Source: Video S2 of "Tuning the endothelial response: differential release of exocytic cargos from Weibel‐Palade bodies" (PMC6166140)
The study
The authors stimulate human umbilical vein endothelial cells (HUVECs) with different agonists and test whether an actomyosin ring at fusing Weibel-Palade bodies affects release of their contents, which include von Willebrand factor and the leukocyte receptor P-selectin.

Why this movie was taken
It is part of a leukocyte rolling assay comparing untreated HUVECs with stimulated HUVECs, with or without the actin drug cytochalasin E. The caption gives this one as stimulated with histamine and adrenalin; the methods add IBMX (100 µM histamine, 10 µM adrenalin, 100 µM IBMX, 5 min), and the caption mentions no cytochalasin E. THP-1 leukocytes in salt solution are then perfused over the HUVEC monolayer at 37°C; the stated wall shear stress is 0.07 Pa. Single greyscale panel; no fluorescent marker is described. THP-1 cells that paused on the monolayer were counted by hand in 1-min movies. No clock or scale bar is printed; frame interval and flow direction are not stated.

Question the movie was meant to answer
How do perfused THP-1 cells move over, and do they interact with, a stimulated endothelial monolayer?

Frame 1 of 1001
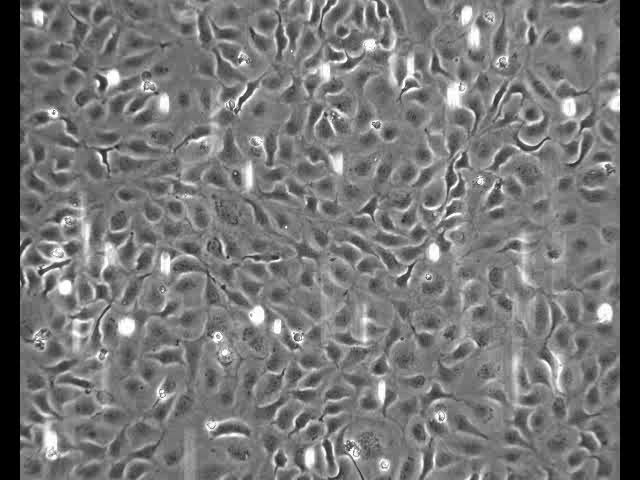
A sheet of human endothelial cells is carrying leukocyte traffic under shear, having just been stimulated to empty its Weibel-Palade bodies. From other work, histamine acts mainly through calcium, while adrenalin, with IBMX blocking cAMP breakdown, acts through cAMP. Both drive these organelles to fuse with the plasma membrane, releasing von Willebrand factor and placing P-selectin on the surface. THP-1 cells carry the P-selectin ligand PSGL-1, whose fast-forming, short-lived bonds can slow a passing cell into rolling or a pause. The assay therefore uses leukocyte behaviour as a readout of P-selectin delivery; neither molecule is visible here.

The HUVECs form a nearly continuous monolayer of flattened polygonal cells with dark nuclear regions, plus some narrow, spindly ones. THP-1 cells are already passing over them, strongly phase-bright. Several are compact and round, so they moved little during the exposure and may be interacting with the endothelium. Others are drawn into short bars or long faint streaks, all along one axis, which marks the flow line; the faintest are probably cells carried fast above the surface. The small, crinkled bright bodies on the monolayer are probably dying cells or remnants. One frame cannot separate rolling from pausing or firm attachment.

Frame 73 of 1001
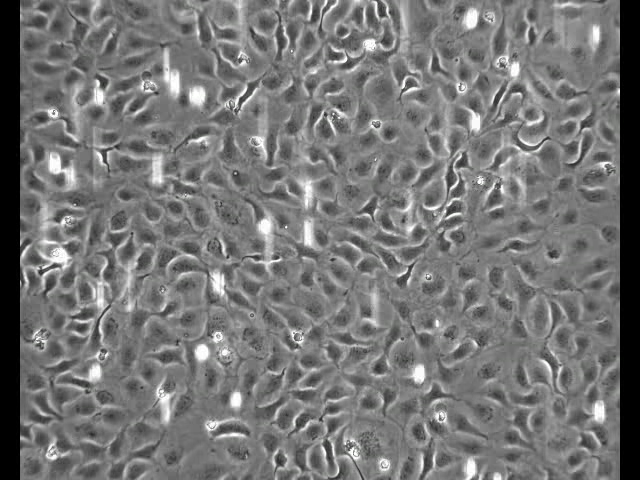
THP-1 cells keep streaming over the endothelium, all in one sense, from the lower toward the upper side of the sheet. Apart from one bright body near the upper middle, present from the first frame and unmoved, none of the round cells has stayed put, so no passing cell was firmly arrested; their compact shape meant slow travel. The fixed body's speckled, irregular outline resembles the attached remnants as much as a THP-1 cell, and its attachment before the movie is likely.

One cell does hesitate. In a pair travelling side by side near the left of centre, the left member reaches an attached remnant and almost stops for one distinct image around frames 21–23, while its partner moves ahead; it then leaves faster than it arrived. Collision with the remnant, or a momentary bond there, could do this, and one short step cannot show P-selectin was involved.

The HUVECs hold their shapes and contacts, with no new gaps opening despite the histamine. The crinkled bodies remain fixed to them, supporting the idea that they are attached remnants and not part of the traffic.

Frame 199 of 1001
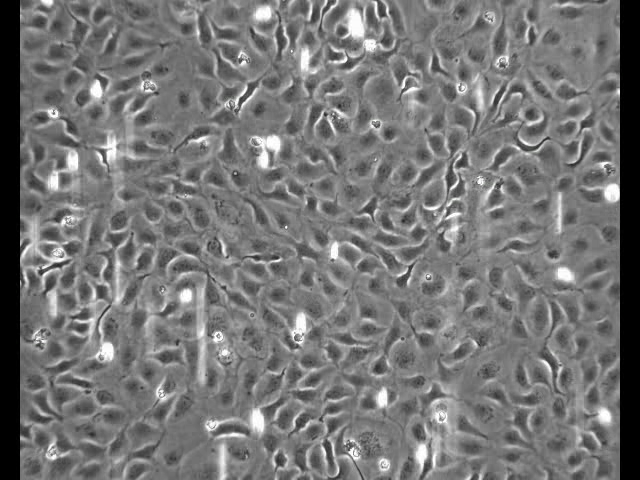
The endothelium is still failing to hold any passing THP-1 cell: round and streaked cells keep being replaced, and only the bright body near the upper middle, there from the start, keeps its place. The slow cells I can follow across this interval each keep close to their own pace, with no clear hesitation. Any pauses were therefore very brief or rare, as fast-dissociating P-selectin–PSGL-1 bonds acting alone would allow. Firm arrest usually needs activated integrins as well.

Compact cells and long streaks coexist, so THP-1 cells travel at very different speeds at the same moment. Height in the shear gradient alone could produce that, with fast cells higher in the stream; brief tethering could slow those at the wall further. Several bright cells now lie beside attached bodies, including a close pair, but passing overlap explains this as well as capture does.

The HUVECs keep their shapes and contacts, so the changing leukocyte pattern reflects continuing traffic rather than rearrangement of the sheet. P-selectin dependence remains unproven.

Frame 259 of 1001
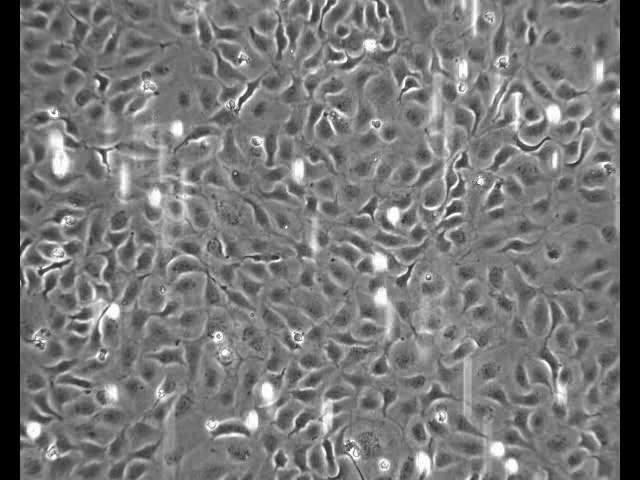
The stimulated endothelium continues to let all the passing THP-1 cells through. The compact bright body near the upper middle, unmoved since the first frame, stays where it was. It could be a THP-1 cell held by many selectin bonds or by integrins, or a rounded cell or remnant; because it was attached before the movie began, it is no evidence of capture during this perfusion.

The bright cells that lay beside attached bodies at frame 199, including the close pair, have gone, while the bodies remain. That favours passing contact or overlap over lasting capture, though a brief tether is still possible. New round cells, some again in close pairs, appear elsewhere alongside long streaks, so slow near-wall travel and fast flow persist together. The HUVECs keep their shapes and contacts. Any P-selectin effect therefore probably lies in short slowing or pauses.

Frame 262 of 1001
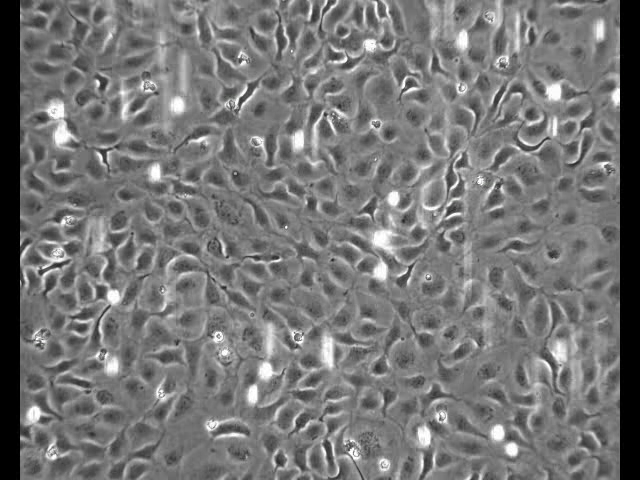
The stimulated endothelium is letting its compact THP-1 cells travel rather than holding them. Over this short step, individual cells move along one line in one sense, from the lower to the upper side of the sheet. The slowest moving cells, including a pair that keeps its spacing, advance by about one cell diameter. Many others go one to two diameters, and elongated cells go further still, so streak length does reflect speed.

Several separated cells share nearly the same slowest pace. That suggests fluid carrying them just above the endothelium, where flow is slowest, more than rolling on P-selectin, which is usually much slower and jerky. Brief tethers between these two views remain possible. Only the fixed bright body noted before stays put, and its adhesion is still unexplained. The HUVECs are unchanged.

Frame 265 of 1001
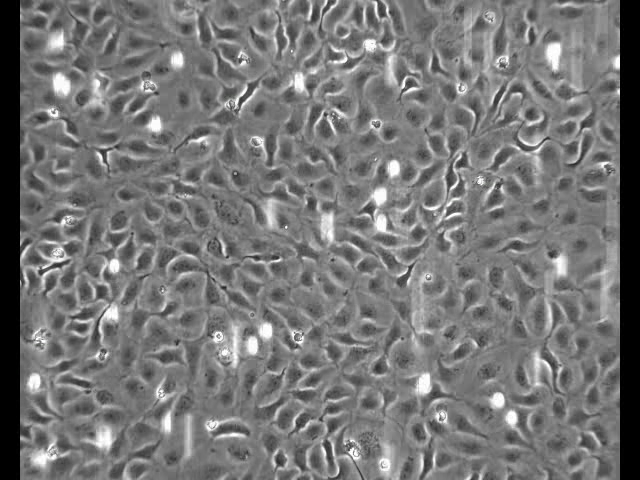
The THP-1 cells are still being carried over the stimulated endothelium, with no tracked cell caught by it. Each keeps its own pace: the slowest, including the closely spaced pair low in the field, advance evenly by about one diameter per step, while elongated cells cover nearly four times as far at an equally constant rate. Brief P-selectin–PSGL-1 tethers should produce uneven steps, so steady transport at different heights in the shear gradient fits better, though bonds shorter than a step could be missed. The last two images are identical, so the apparent standstill of all cells there is a repeated frame, not a pause.

At the upstream left, two THP-1 cells pass over an attached crinkled body without clear slowing, leaving it exposed. Elsewhere a faster cell gains on a slower neighbour, so close pairs can form by overtaking alone. The compact bright cell noted earlier stays fixed, and the HUVECs keep their contacts.

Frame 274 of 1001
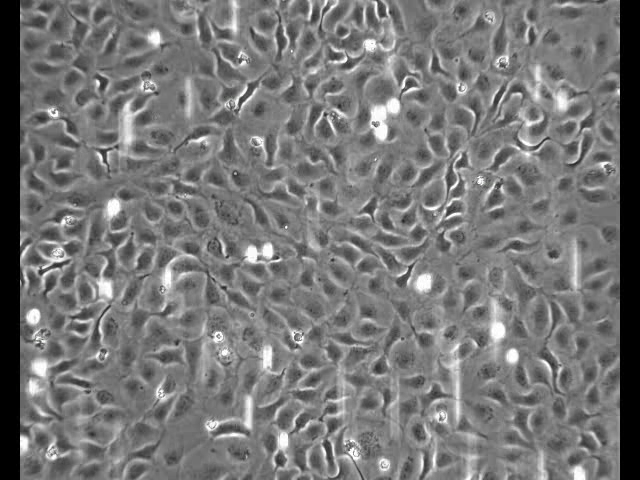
The THP-1 cells keep travelling at their own steady speeds, and the stimulated endothelium catches none of those I can follow. Near the upper middle, a loose file closes into a cluster over an attached remnant: the leader advances about one diameter per distinct image, while the two behind gain on it at an equally constant pace. The second passes the remnant without losing speed, and a slow cell at the left edge also passes another remnant without stopping. The cluster is thus overtaking, not capture or recruitment by an adherent cell.

Several distant cells share the slowest pace, roughly one diameter per step, which suggests a floor set by near-wall flow; brief P-selectin tethers would probably make steps irregular. The closely spaced pair I described as keeping its spacing is actually drifting apart slowly, so its members are not linked. The fixed bright cell and the HUVEC sheet are unchanged, and repeated images still hide any very short pauses.

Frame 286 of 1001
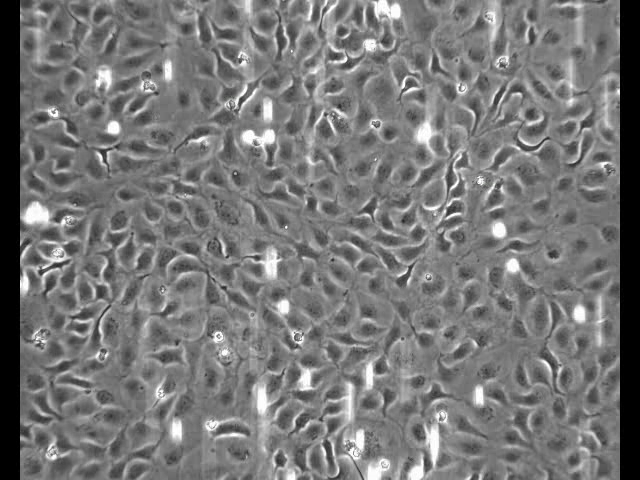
The stimulated endothelium still arrests none of the THP-1 cells I can follow, but one of them now shows a possible brief interaction. In a pair of cells between the left side and the centre, both first advance evenly. The left one then comes alongside an attached remnant, covers less ground and shifts slightly sideways; this is the remnant where another cell hesitated near the start. Bumping into the remnant, or flow disturbed around it, explains the sideways shift most simply; a momentary bond is possible, but one short step cannot show P-selectin was involved.

Elsewhere, transport remains smooth. Near the left side a faster THP-1 cell overtakes a slow one without losing speed. The earlier cluster separates, two of its members passing beside the fixed bright cell without stopping, so that cell is not visibly recruiting others. Another cell moves off a remnant at an almost constant pace. The slowest cells keep a pace of just over one diameter per distinct image. The HUVECs keep their contacts.

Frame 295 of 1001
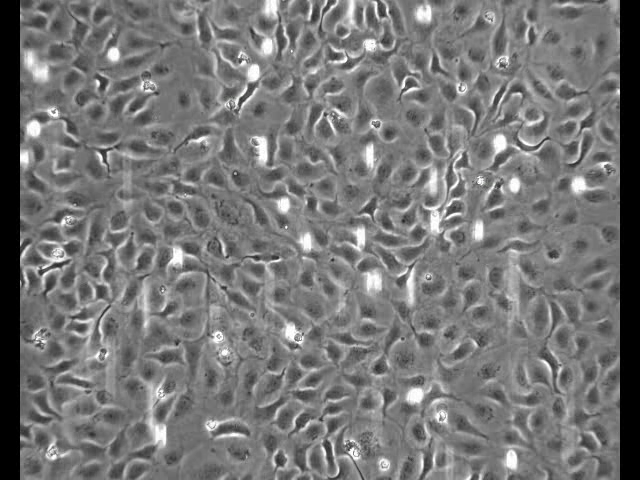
The slowing of the left cell of the pair beside the attached remnant deepens, then ends. Its next step is less than half of those that follow, while its partner keeps pace and moves ahead. It then slips round the remnant and travels on evenly at about one diameter per distinct image. A short hold against an obstacle, by collision or a momentary bond, fits this, and it repeats what another cell did at the same remnant near the start. Because it happens at a remnant, not on open endothelium, it says little about P-selectin on the HUVECs.

Most other THP-1 cells I can follow keep constant speeds. In the lower middle, one passes another remnant with no clear slowing, so remnants do not slow every cell. Cells at the upper left and right of centre set a common slow pace of just over one diameter. Such even motion still favours near-wall flow over jerky rolling. The fixed cell stays, and the HUVEC contacts persist.

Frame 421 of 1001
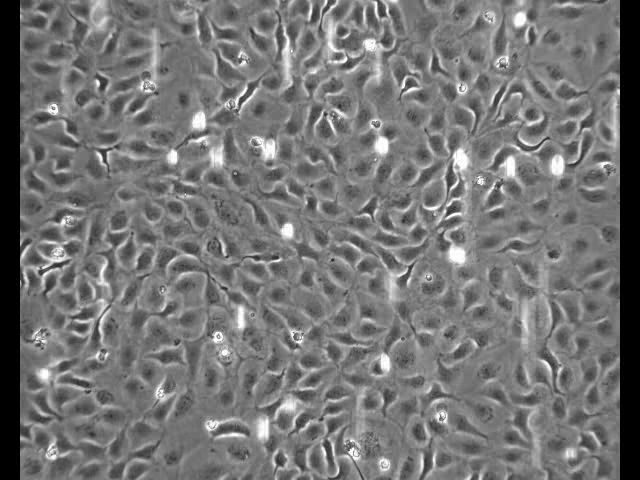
The stimulated endothelium keeps exchanging one set of passing THP-1 cells for another, and I see no new cell firmly arrested. Apart from the fixed bright cell, none I can follow holds its place.

The remnant left of the upper middle has a THP-1 cell beside it at both ends of the interval, but stands bare in between and is visited more than once. These are therefore successive passers-by, not one captured cell. One of them, around frames 359–363, drops to about two-thirds of its own pace alongside the remnant and regains it at once. This is the remnant where two earlier cells hesitated, so it acts repeatedly as an obstacle or a weakly sticky spot; which of the two is not shown. The cell beside the remnant in the lower middle is soon gone.

Compact cells and long streaks persist together without a clear build-up of slow cells, so adhesion is not visibly strengthening. The HUVECs keep their contacts. If P-selectin–PSGL-1 bonds form on open endothelium here, they are too short or too few to slow these cells visibly.

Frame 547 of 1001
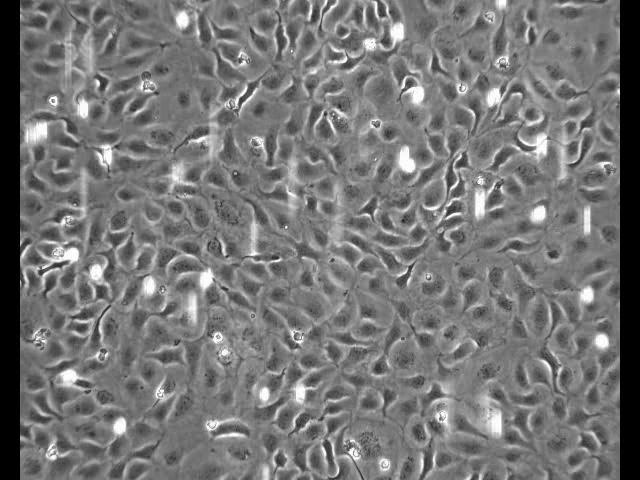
The stimulated endothelium is still in steady exchange with the stream: THP-1 cells arrive and leave, with no newly arrested cell and no lasting build-up of compact ones. Their number rises and falls between views without a clear trend, as uneven delivery by the flow would produce. If P-selectin is tethering cells here, bond breakage keeps up with capture, but the same balance would appear with no bonds at all.

Compact cells sometimes travel in pairs or small groups, including a touching pair right of the upper middle at the end. None of these groups persists in place, so overtaking or cells arriving together explains them better than recruitment by a captured cell.

The fixed bright cell has now held from the first frame to 547 without visible spreading or crawling, and no followers collect downstream of it. It could be a firmly bound THP-1 cell or a rounded remnant. The HUVECs keep their shapes and contacts, so the stimulated sheet shows no visible retraction under shear.

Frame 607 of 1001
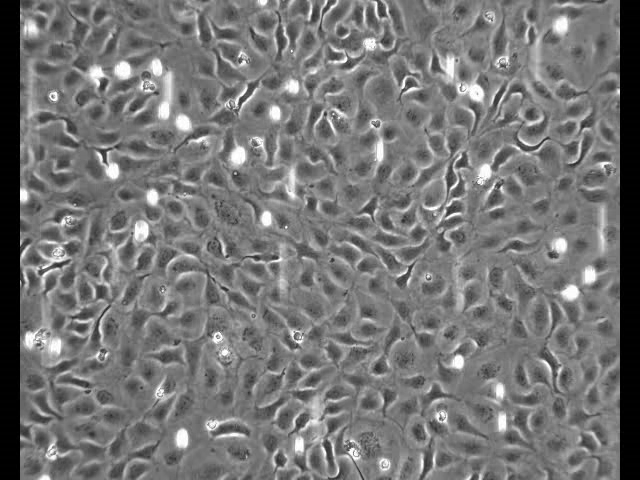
A THP-1 cell is briefly held over the stimulated endothelium, at an attached remnant in the upper left. It arrives at about one and a half diameters per distinct image, runs into the side of the remnant and then inches round it, covering only about one diameter in seven distinct images (frames 565–579), before being carried off downstream at its former pace. If the movie lasts one minute, this is a hold of just under a second. The duration suits a short-lived bond, but the cell is pressed against an obstacle, so P-selectin on the HUVECs need not be involved.

A whole cohort of slow cells also crosses without arrest. About ten enter at the upstream left by frame 577 and keep nearly the same arrangement as they travel to the downstream left by frame 607, each covering roughly five to eight diameters every ten frames. The crowding on the left is therefore a passing cluster, delivered unevenly by the flow, and not accumulation on adhesive HUVECs. Bonds lasting a frame or two could still be averaged out. The fixed bright cell and HUVEC contacts persist.

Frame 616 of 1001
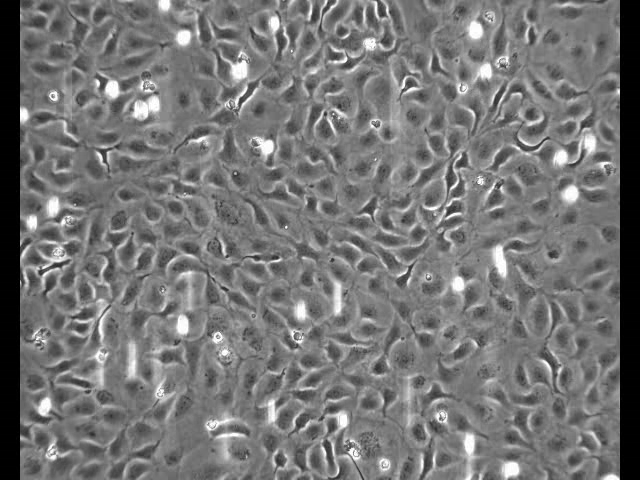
The slow THP-1 cells sort themselves by their own speeds as they cross the HUVECs, and none that I can follow is arrested. In the upstream-to-middle left, a larger cell starts about two diameters behind a smaller one. It closes at a steady rate until the two are nearly side by side, each holding its pace (about 1.5 and just over one diameter per distinct image). A larger body projects further into the shear gradient, so size or height could explain its advantage. A bond between them would have pulled their speeds together, which has not happened so far.

On the upper right, a cell that had been travelling faster now moves past an attached remnant at about half the pace of a follower, regaining some speed as it leaves. The follower gains on it along much the same lane without slowing. The first cell may be closer to the remnant, or briefly bonded to it or to the HUVECs beneath; such slowing is therefore a matter of individual cells, not of the patch alone. The left-hand cohort mostly leaves downstream, confirming that its crowding was transient. The fixed bright cell and HUVEC contacts persist.

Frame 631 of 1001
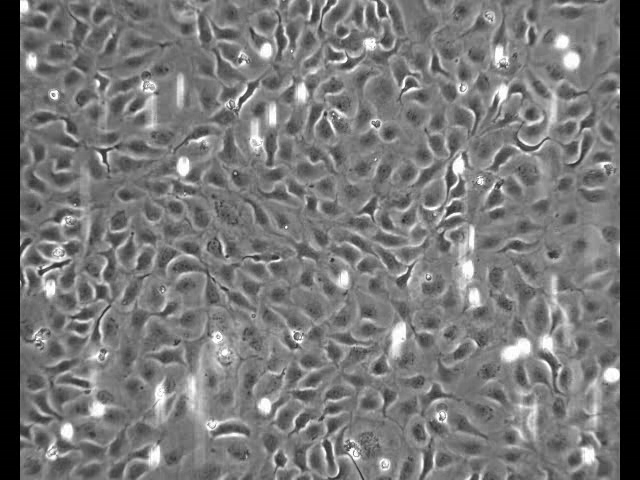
The stimulated HUVECs still arrest no THP-1 cell I can follow, but neighbouring THP-1 cells sometimes affect one another's travel. The pair at the downstream left no longer behaves as I described: after drawing level, its members stay almost side by side through frame 626, both near one diameter per distinct image, instead of the larger pulling ahead. Contact, shared flow disturbance or a weak cell–cell bond could match their speeds; an endothelial tether is not needed.

In the lower right, another cell comes from about one diameter behind, touches or overlaps a slower neighbour and edges just ahead of it. The slower one keeps its pace while the passer loses little speed, so contact does not always lock cells together.

Right of centre, a compact THP-1 cell crosses flat and then narrow, spindly HUVECs in nearly even steps, showing no adhesive patch strong enough to hold it. The fixed bright cell and HUVEC contacts persist; sub-step P-selectin tethers remain possible.

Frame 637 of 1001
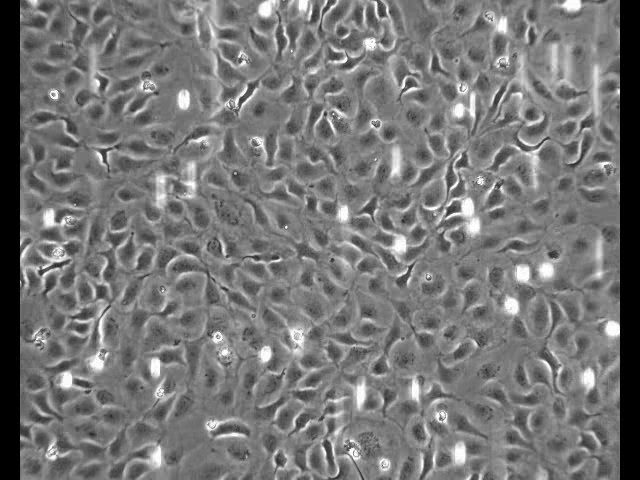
THP-1 cells that touch over the stimulated HUVECs part again at once, so contact leaves no lasting bond between them or with the sheet. In the lower right, the passer that had edged ahead of its slower neighbour now pulls away at about one and a half diameters per distinct image, in equal steps, while the neighbour stays near one, also evenly. A third cell beside them keeps almost exactly the passer's pace without touching it, so matched speeds need no cell–cell bond. This weakens that option for the side-by-side pair described earlier.

The slow neighbour also shares its pace with compact cells at the lower left, lower middle and far right edge. That common floor across separate areas suits near-wall flow better than local P-selectin tethering, although uniform weak drag on every cell could look similar. Nearer the centre, a streaked cell passes a compact one at about twice its speed without visible slowing. No new cell is arrested; the fixed cell and HUVEC contacts persist.

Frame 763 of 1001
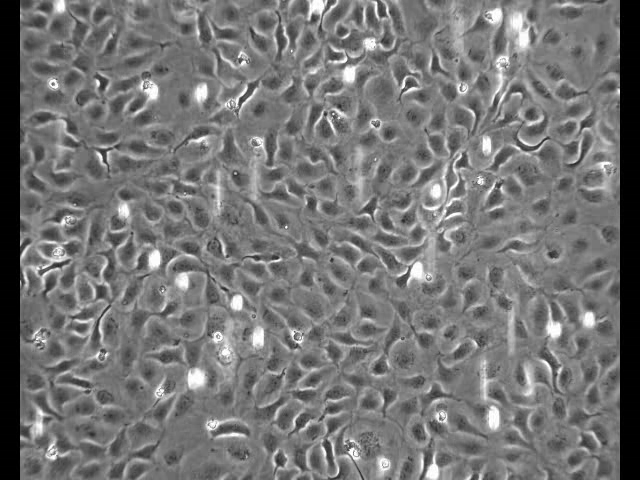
The stimulated endothelium slows one THP-1 cell on what looks like open HUVEC surface. Near the downstream edge, left of the middle, it travels at about one and a half diameters per distinct image until frame 669, then loses pace step by step to less than a third of that and creeps to the edge of view by frame 679. No remnant lies there. Brief P-selectin–PSGL-1 bonds, or another weak adhesion, would brake a cell this way; sinking closer to the wall could slow it too, though less readily this far. The other cells still come and go, with no slow or arrested population building up.

One small bright body near the upper left is being carried very slowly across the sheet. It did not move until about frame 250 and now creeps downstream by less than one THP-1 diameter in this interval, roughly a hundred times slower than the slowest passing cells, while neighbouring HUVECs and remnants stay put. It may be a loosely attached remnant dragged by shear, or a small cell rolling on many renewing bonds.

Further to the right, the THP-1 cells beside the same attached remnant at frames 742 and 763 are two successive visitors; the first is carried off within a few frames. The fixed bright cell and HUVEC contacts persist.

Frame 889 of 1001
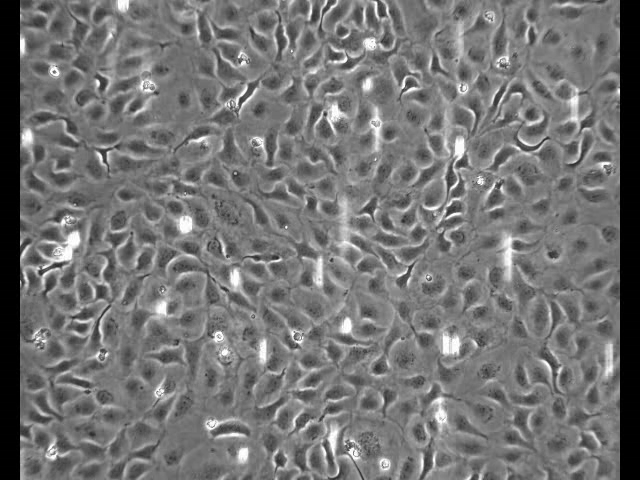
The stimulated endothelium receives a denser wave of THP-1 cells and then clears it, again keeping no newly arrested cell. Compact cells are most numerous around frame 785 and clearly fewer by 868–889. A falling population argues against adhesion building up, and uneven delivery by the stream explains both phases.

One member of a pair does slow on open endothelium, on the right. The two come in together at about two diameters per distinct image; from frame 853 one falls to about half a diameter and less for four or five images, while its partner keeps well ahead of it. By frame 865 it is moving fast again. No remnant lies under it. One of two neighbours braking and then being released fits a short adhesive contact with the HUVECs, P-selectin being one candidate; the molecule is not shown.

The granular site near the upper middle has bright cells beside it at 784, 805, 847 and 889 but stands bare at 826 and 868. The large visitor at 847 is a clump of touching cells that crosses without stopping. The small body near the upper left keeps creeping downstream, by roughly one THP-1 diameter. The fixed bright cell and HUVEC contacts persist.

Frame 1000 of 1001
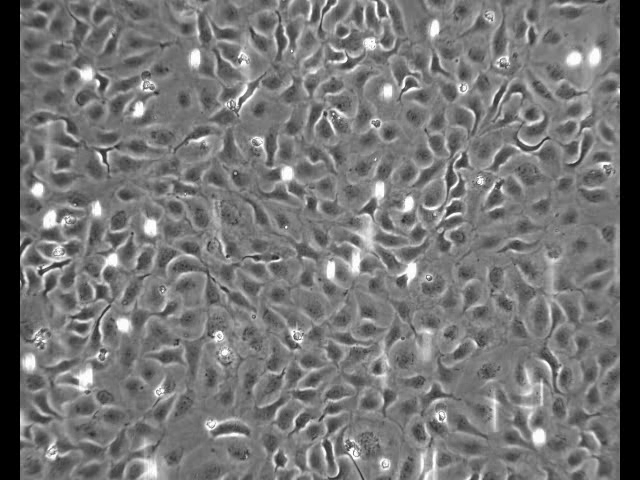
The stimulated endothelium now gives its clearest interaction with a passing THP-1 cell. In the lower part of the sheet, left of the middle, a cell entering at frame 943 travels at about one diameter per distinct image. Between about frames 957 and 971 it inches forward at a fifth to a third of that pace over HUVECs with no remnant beneath, then regains its pace and travels on. Slow continuous motion followed by full release is what brief rolling on renewing bonds looks like; P-selectin is a candidate, but no marker shows it. At the right edge another cell slows for a few images as it meets an attached remnant (frames 931–937).

The small creeping body near the upper left breaks free: between frames 945 and 959 it accelerates over several images from almost no motion to the pace of the slowest THP-1 cells and is swept downstream. Its attachment was reversible, and shear probably broke the last contacts one after another. Whether it was a remnant or a small rolling cell is still undecided.

Compact cells thin out around frames 910–930 and are more numerous again at the end, as uneven delivery would produce. The granular site stands bare, while the fixed bright cell and HUVEC contacts persist. Whether slowing increases with stimulation needs the untreated comparison.

